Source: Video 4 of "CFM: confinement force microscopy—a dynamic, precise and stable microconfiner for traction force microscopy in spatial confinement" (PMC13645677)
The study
The authors built a motorised device that holds living cells between two soft polyacrylamide gels at an adjustable gap, so that cells can be imaged, and the forces they exert measured, under vertical confinement.

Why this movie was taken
It is one of the proof-of-concept experiments on immune cells. The cells are neutrophils differentiated from mouse HoxB8 cells (Lifeact-EGFP), with no drug treatment mentioned. On-screen labels give red as neutrophil actin (GFP, shown in red) and green as neutrophil nucleus (a SYTO red nucleic acid stain, shown in green). The gap is 4.2 µm; the schematic shows 21 kPa above and 1.2 kPa below. Lower left: whole field. Right: enlargement of the blue-boxed region, with two further blue boxes inside it. Top left: a thin red strip, apparently a side view (not labelled). Spinning-disk imaging. The printed clock runs from 00:00 to 07:45 min (apparently min:s); frame interval not stated. Scale bars 50 µm.

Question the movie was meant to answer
What do the shapes of neutrophils and their nuclei look like over time while the cells are held in a narrow gap between two gels?

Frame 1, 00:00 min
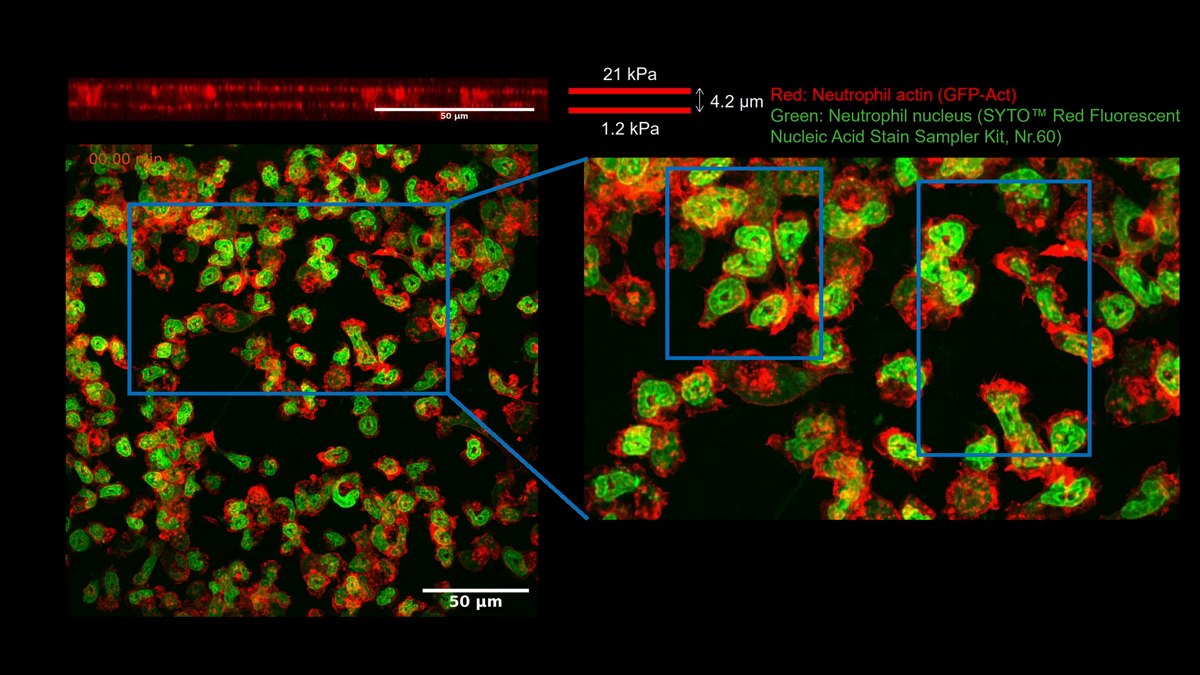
These are mouse neutrophils, fast amoeboid cells that in the body squeeze through vessel walls and tissue pores. Branched actin normally pushes out a broad front, while myosin contracts the cortex and rear. The nucleus, the bulkiest organelle, must deform to follow, and mouse neutrophils are thought to ease this with ring-shaped or lobed nuclei and a compliant lamina. Here, a 4.2 µm gap, narrower than a rounded neutrophil, should press on cell and nucleus together. The movie asks how both shapes evolve under that load, between a stiff and a soft gel.

The population is already flattened but structurally varied. Lifeact marks a cortical rim with ruffles and fine spikes around most cells, plus actin puncta within some, so actin is assembled in many places rather than at one front. Many nuclei are rings with a central hole or folded lobes, as expected for this lineage. A few cells are elongated: one has a broad, actin-rich, spiky end and a nucleus drawn out along its narrow body, suggesting a polarised cell, though a second nucleus overlaps its base and one frame cannot prove migration. Some wide cells have only weak SYTO signal; they may be less mature, damaged or another cell state. Many cells touch, so neighbours also constrain shape.

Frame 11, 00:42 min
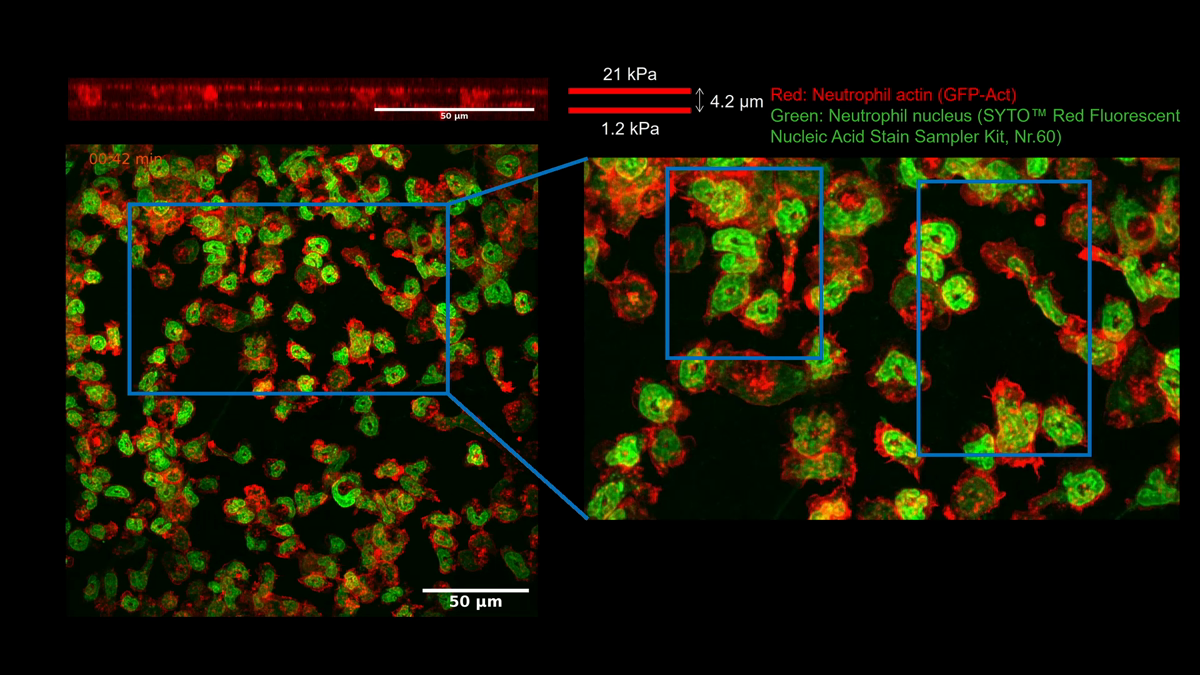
The confined neutrophils remodel actin within tens of seconds but mostly stay where they are, so the gap has not frozen their cortex. The elongated cell's spiky, Lifeact-rich end hardly advances, which weakens the earlier suggestion of polarity. The drawn-out nucleus and the second nucleus at its base instead slide onto each other, until by 00:42 the two nearly coincide and the shared outline becomes short and broad. Two neutrophils are therefore probably passing over or around each other, which in so narrow a gap requires both to be thin and pliable.

Other cells pull in processes. One thin, actin-dense tail shortens by several micrometres and becomes a compact rod. A pointed, Lifeact-rich process near the stretched cell withdraws toward its own cell body by about 9 µm, at an even 4–5 µm per 20 s. Myosin-driven contraction is the probable cause, though detachment could contribute.

That stretched cell pushes a broader lamella outward while its nucleus remains drawn out, apparently as two lobes joined by a thin strand, although two adjacent cells cannot be excluded. In the neighbouring cluster, cells partly separate and one rounds up around its ring nucleus.

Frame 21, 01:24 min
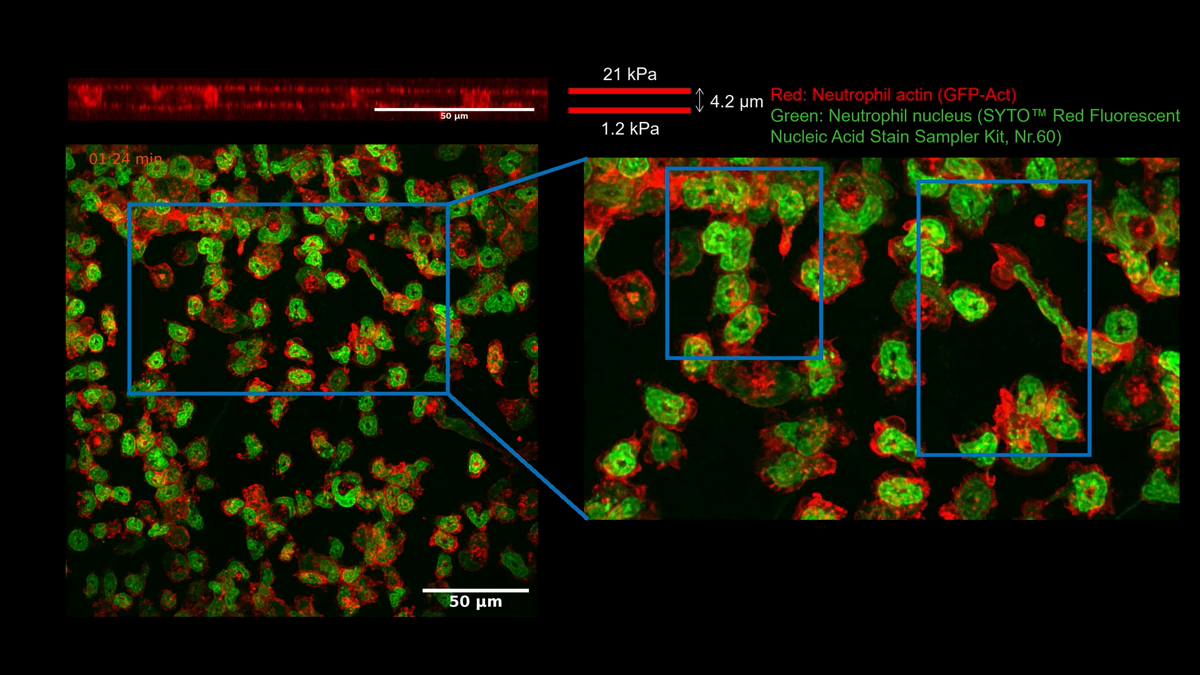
The neutrophils pull in trailing ends and re-extend elsewhere, so some now migrate rather than only change shape, qualifying the earlier "mostly stay where they are". The cell with the rod-like tail moves toward the crowded group; its tail tip follows by roughly 10 µm, at a steady 4–5 µm per 20 s, and stays connected to the cell body. That favours a contracting uropod over drift out of plane. Myosin II is the probable motor: in other work, mouse neutrophils need RhoA-driven myosin contraction to retract the uropod (PMC3808352).

The stretched cell keeps a curved, Lifeact-rich lamella at its free end while its other end stays against neighbours. Its two nuclear lobes now merge into one continuous strand about 20 µm long, making a single cell likelier. Probably tension between front and anchored rear draws out the compliant nucleus.

Elsewhere, the two overlapped nuclei of the lower cluster come apart as separate rings, a ring-nucleus cell separates from its column as its nucleus becomes oval, and a V-shaped nucleus closes into a compact ring. With the gap apparently constant in side view, these opposite changes point to cell-generated forces rather than increasing compression.

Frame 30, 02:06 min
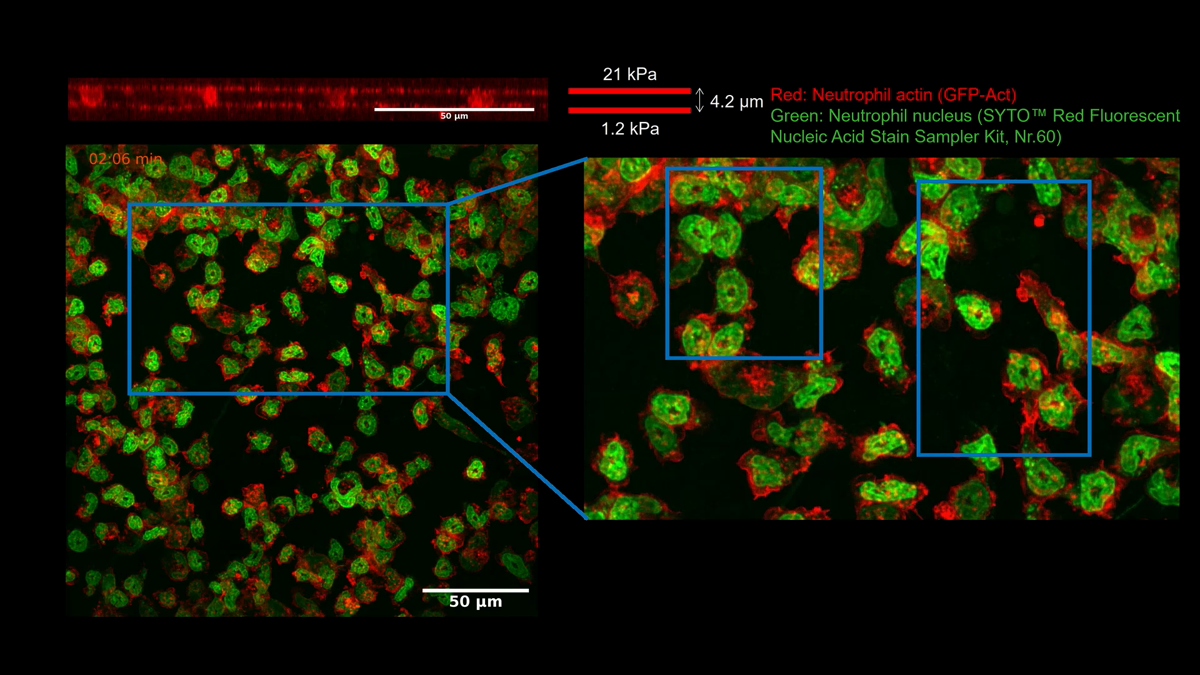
The stretched neutrophil loses its free-end protrusion and pulls back toward its neighbours, which corrects my "front against anchored rear" reading: the lamella did not become a stable leading edge. The lamella first breaks from a smooth fan into ruffled lobes, then narrows as its tip withdraws roughly 10 µm. The nucleus shortens and thickens with it, as expected if the tension drawing it out has eased. Loss of grip on the gels plus cortical contraction probably explains this, though the cell may instead be repolarising toward its neighbours.

The rod-like tail continues to shorten until only a small stub projects from the crowded group, consistent with uropod retraction. In the lower cluster, one of the cells that had overlapped moves clear around its ring nucleus, while an actin-dense patch beside it shrinks into a ragged, narrow process; this may be its own trailing tail or a neighbour's. The nearby column splits around another ring-nucleus cell. Contacts therefore remain loose enough for rearrangement. In side view the lines that probably mark the gel surfaces have moved only slightly closer, by about 4%.

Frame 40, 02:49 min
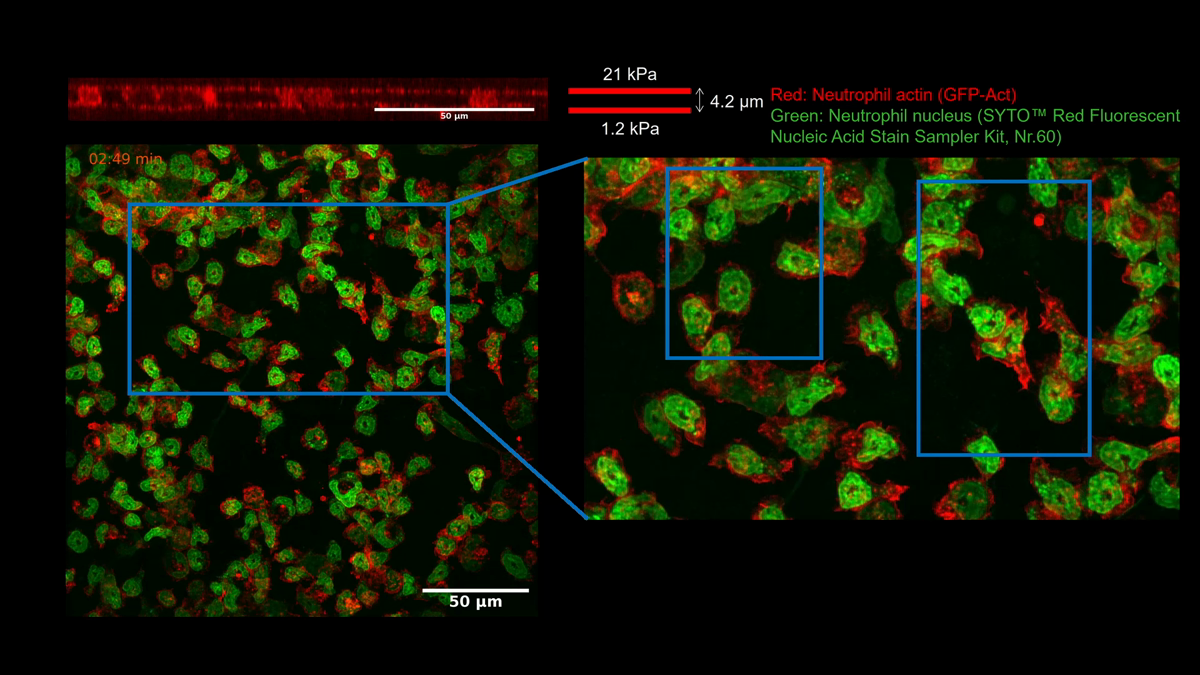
Several neutrophils now translocate clearly, with the nucleus carried well forward and Lifeact concentrated behind. In the lower cluster, one cell leaves its ring-nucleus neighbour and travels about 10 µm in some 40 s until it abuts another cell. It becomes wedge-shaped, with a dense actin tail and a thin strand that later shortens. The tail is continuous with the ragged process seen before, so that process was probably this cell's uropod. Rear contraction probably helps push the nucleus forward, though myosin and traction are not shown. As the cell runs into its neighbour, its nucleus folds into two lobes around the contact.

At the edge of the crowded group, another neutrophil slips out between a crescent-nucleus cell and a wide, weakly SYTO-stained one. Its nucleus first narrows and lengthens, then shortens and broadens as the cell emerges, suggesting temporary lateral squeezing by neighbours; the gap itself has narrowed by only about 5% since the start, which cannot explain a change that reverses.

The formerly stretched cell keeps withdrawing, thinning and leaving fine actin remnants, probably retraction fibres at residual adhesions. The wide cell with central actin puncta stays put, so motility differs under the same confinement.

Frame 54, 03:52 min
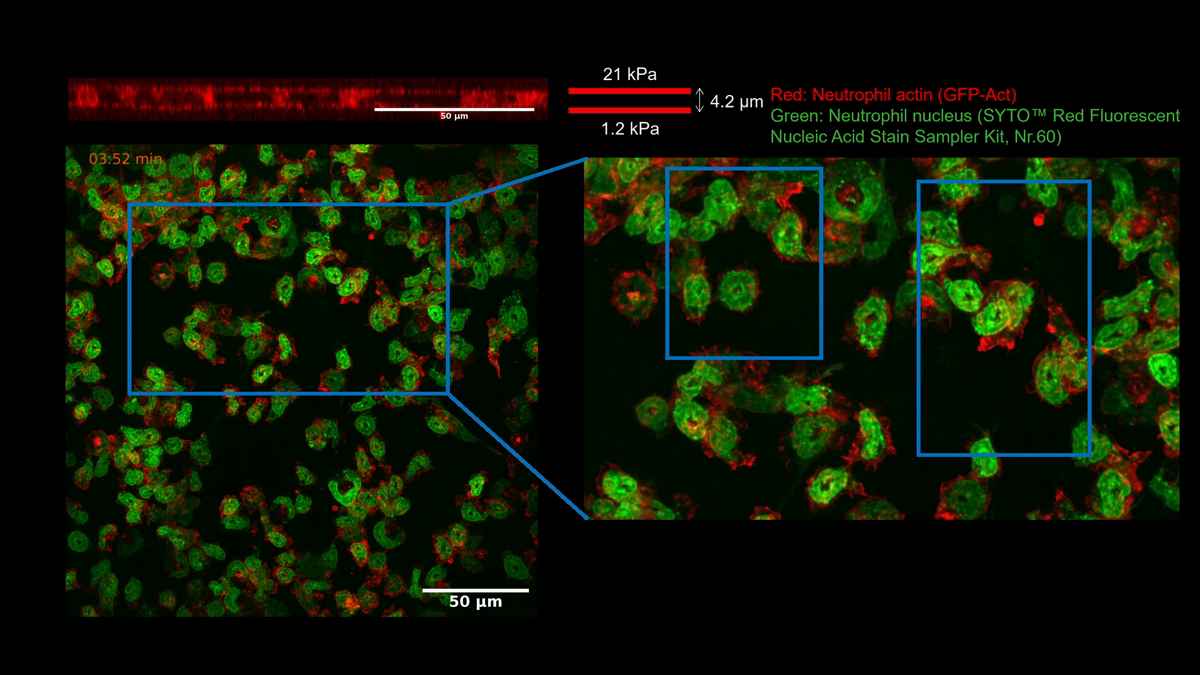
Neutrophils under the same load alternate between tail-dragging migration and rounding up. Below the isolated ring-nucleus cell, a neutrophil with a spiky, Lifeact-rich tail travels about 9 µm at a fairly even 2–4 µm per 20 s, with its front reaching a neighbour by 03:31. The tail then shortens and thickens while the nucleus stays oval along the direction of travel, consistent with uropod retraction while the cell is still polarised. The neighbour's former partner separates as a small, round cell.

The isolated cell loses its pointed shape after its neighbours' link breaks: its oval nucleus becomes a nearly circular ring of unchanged area within a finely spiked cortex. Rounding while the gap is, if anything, slightly narrower than at the start probably reflects more even cortical tension after polarity or contact is lost.

The cell beside the wide, weakly stained one turns toward the upper group as its nucleus curves into a crescent by 03:31. A dense, frayed Lifeact mass touches its upper end by 03:52, but this mass has been drawing back along the edge of the upper group and is continuous with cells there, so it is probably the tail of one of them rather than a new front. The cell with central actin puncta still barely moves.

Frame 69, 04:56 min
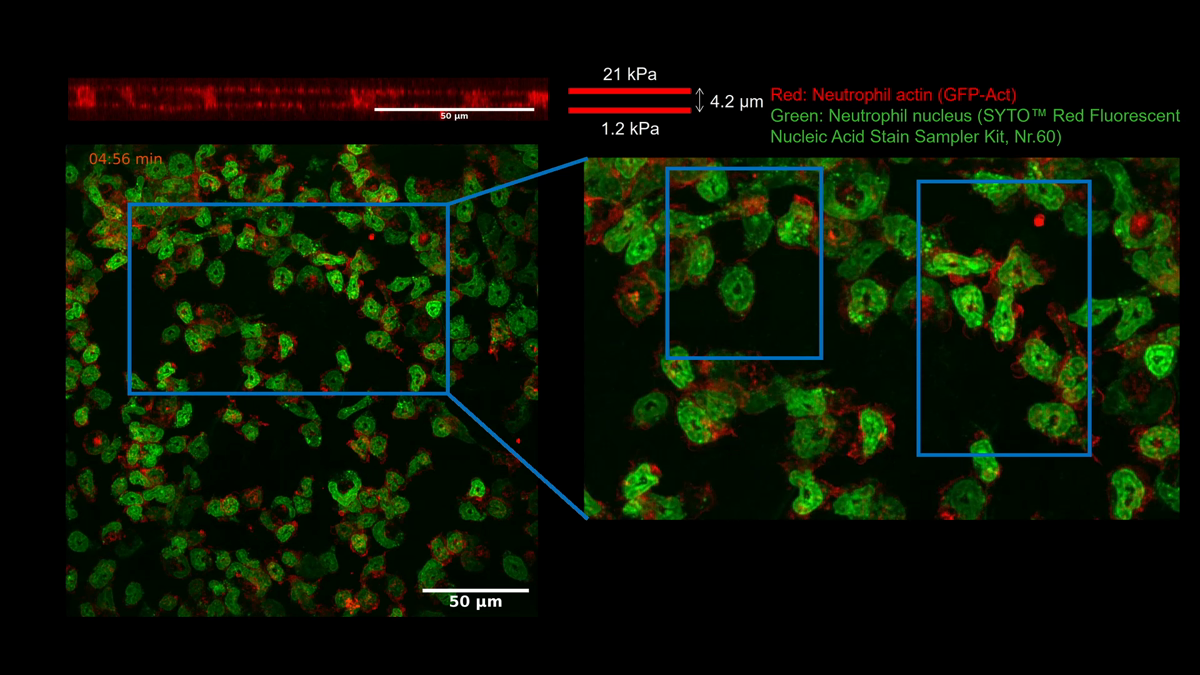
A neutrophil here pushes its nucleus into a narrow path it had already opened with an actin-rich process, so protrusion precedes the bulk of the nucleus. At the upper left of the small cluster, converging SYTO-bright folds taper into a thin strand that already reaches the end of the process at 04:13. By 04:34 a broad nuclear tongue has filled about 8–9 µm of that strand's course; the wide rear then follows, leaving a rod-shaped nucleus. Pulling from the front and contraction behind could both contribute.

Beside it, two overlapping cells separate. The lower one's spiky Lifeact-rich end withdraws, briefly becoming a compact actin cap, and its nucleus later narrows, probably as the cell squeezes upward between neighbours. Farther down, a ring-nucleus cell travels roughly 10 µm into open space, trailing actin that marks its probable uropod. In the upper group, the frayed Lifeact-rich tail draws back another 8–9 µm behind a granular, SYTO-stained cell body, so it too behaves as a uropod.

The isolated cell's nearly circular nucleus becomes oval again, so its rounding was reversible. The gel surfaces are by now some 8–9% closer in side view, yet this nucleus keeps the same area, so these shapes still track individual cell activity rather than a progressive flattening.

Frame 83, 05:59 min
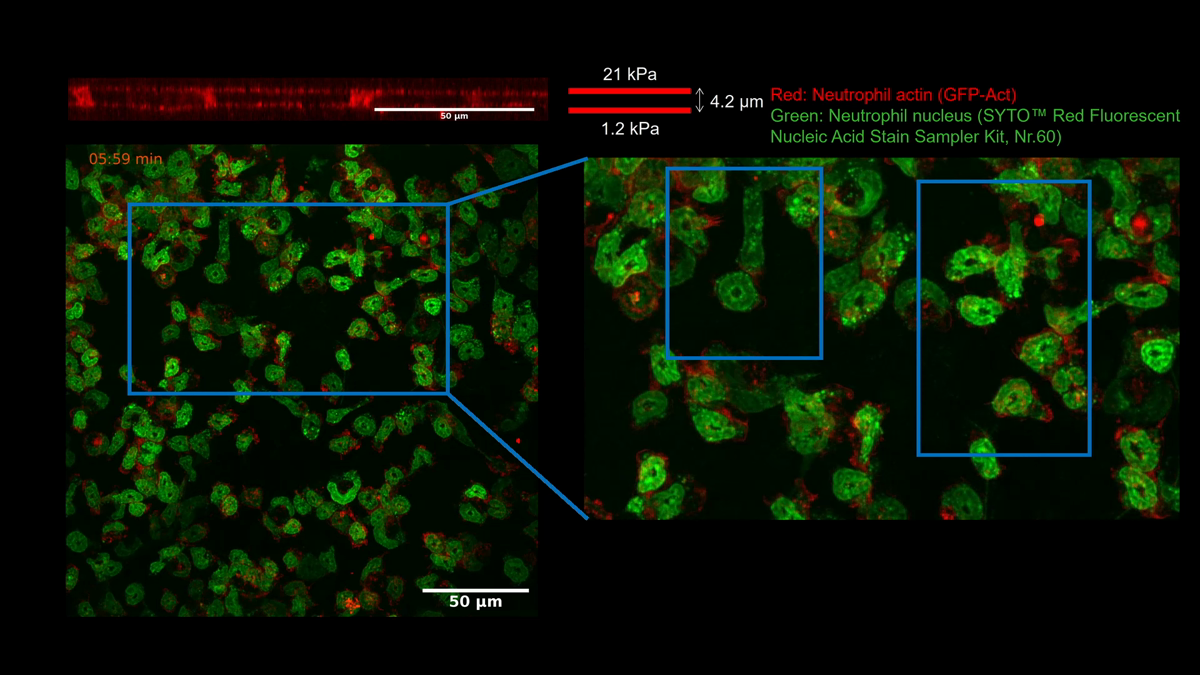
The earlier guess that the narrow-nucleus neutrophil was squeezing upward between its neighbours is now supported. Its nucleus moves about 12 µm toward the upper group as its lower end withdraws, and broadens again as it meets the cells there. A neighbour's nucleus thins at the contact; the slender, dimmer SYTO tongue beyond the bright nucleus at 05:59 lies where that nucleus was and is probably part of it, pushed aside. The adjacent oval nucleus reorients from upright to crosswise as space opens.

The upper group's frayed, Lifeact-rich tail withdraws a further 12 µm or so, uncovering a weakly stained neutrophil that lay beneath it. This cell extends about 5 µm to reach the isolated ring-nucleus cell, as a column about 20 µm long and 5 µm wide. It has only a small Lifeact patch at the contact, so its driving force is unclear; SYTO also binds RNA, so the column may include cytoplasm. The isolated cell hardly moves, and its nucleus rounds again.

The lower ring-nucleus cell continues another 10 µm or more into open space, its actin tail shortening behind it. To its upper right, another cell advances until its nucleus overlaps the actin-rich process left by the formerly stretched cell, then stalls, still joined to a neighbour by a beaded SYTO strand.

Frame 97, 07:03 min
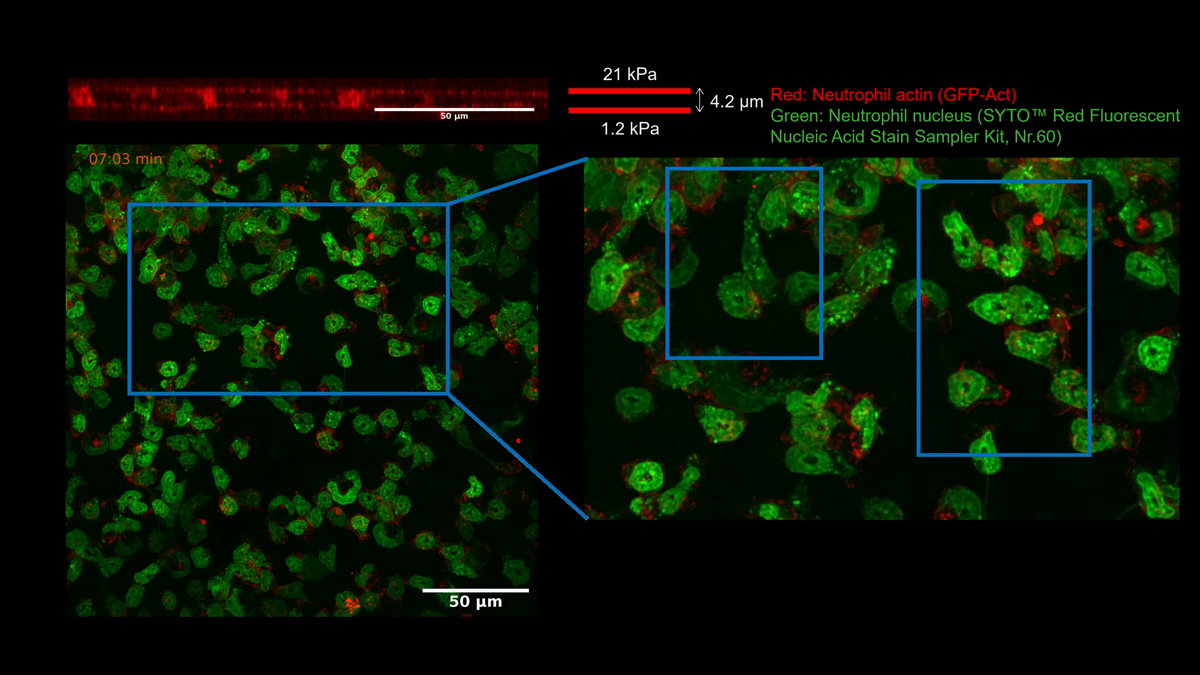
A neutrophil moves forward by sending one nuclear lobe ahead and then drawing the rest after it. At 06:20 the cell with the beaded SYTO strand has a lobe bent toward the crosswise oval nucleus. By 06:41 its whole nucleus has shifted about 9 µm from its 05:59 position and abuts that cell. The strand has let go of the former neighbour, which has shortened into an oval, and by 07:03 it trails as a thin, Lifeact-tipped tail whose end has withdrawn about 6 µm in 20 s. The strand was therefore probably a tether whose release let both cells recoil or contract. The dense Lifeact patch that the nucleus had overlapped stays behind, against the ring-nucleus cell below, so it probably was never part of the moving cell.

In the upper group, the bright nucleus compacts while the dimmer slender tongue stays in place beside it, as expected if the tongue belongs to a neighbour. An adjacent nucleus lengthens away from it. The lower ring-nucleus cell travels another 12 µm or so, still trailing actin.

The column thins and beads above while broadening against the isolated cell, probably as cell contents flow forward and overlap it; fusion is not shown. In side view the gel surfaces now lie some 10–15% closer than at the start, a slow approach that does not match these fast, opposite shape changes.

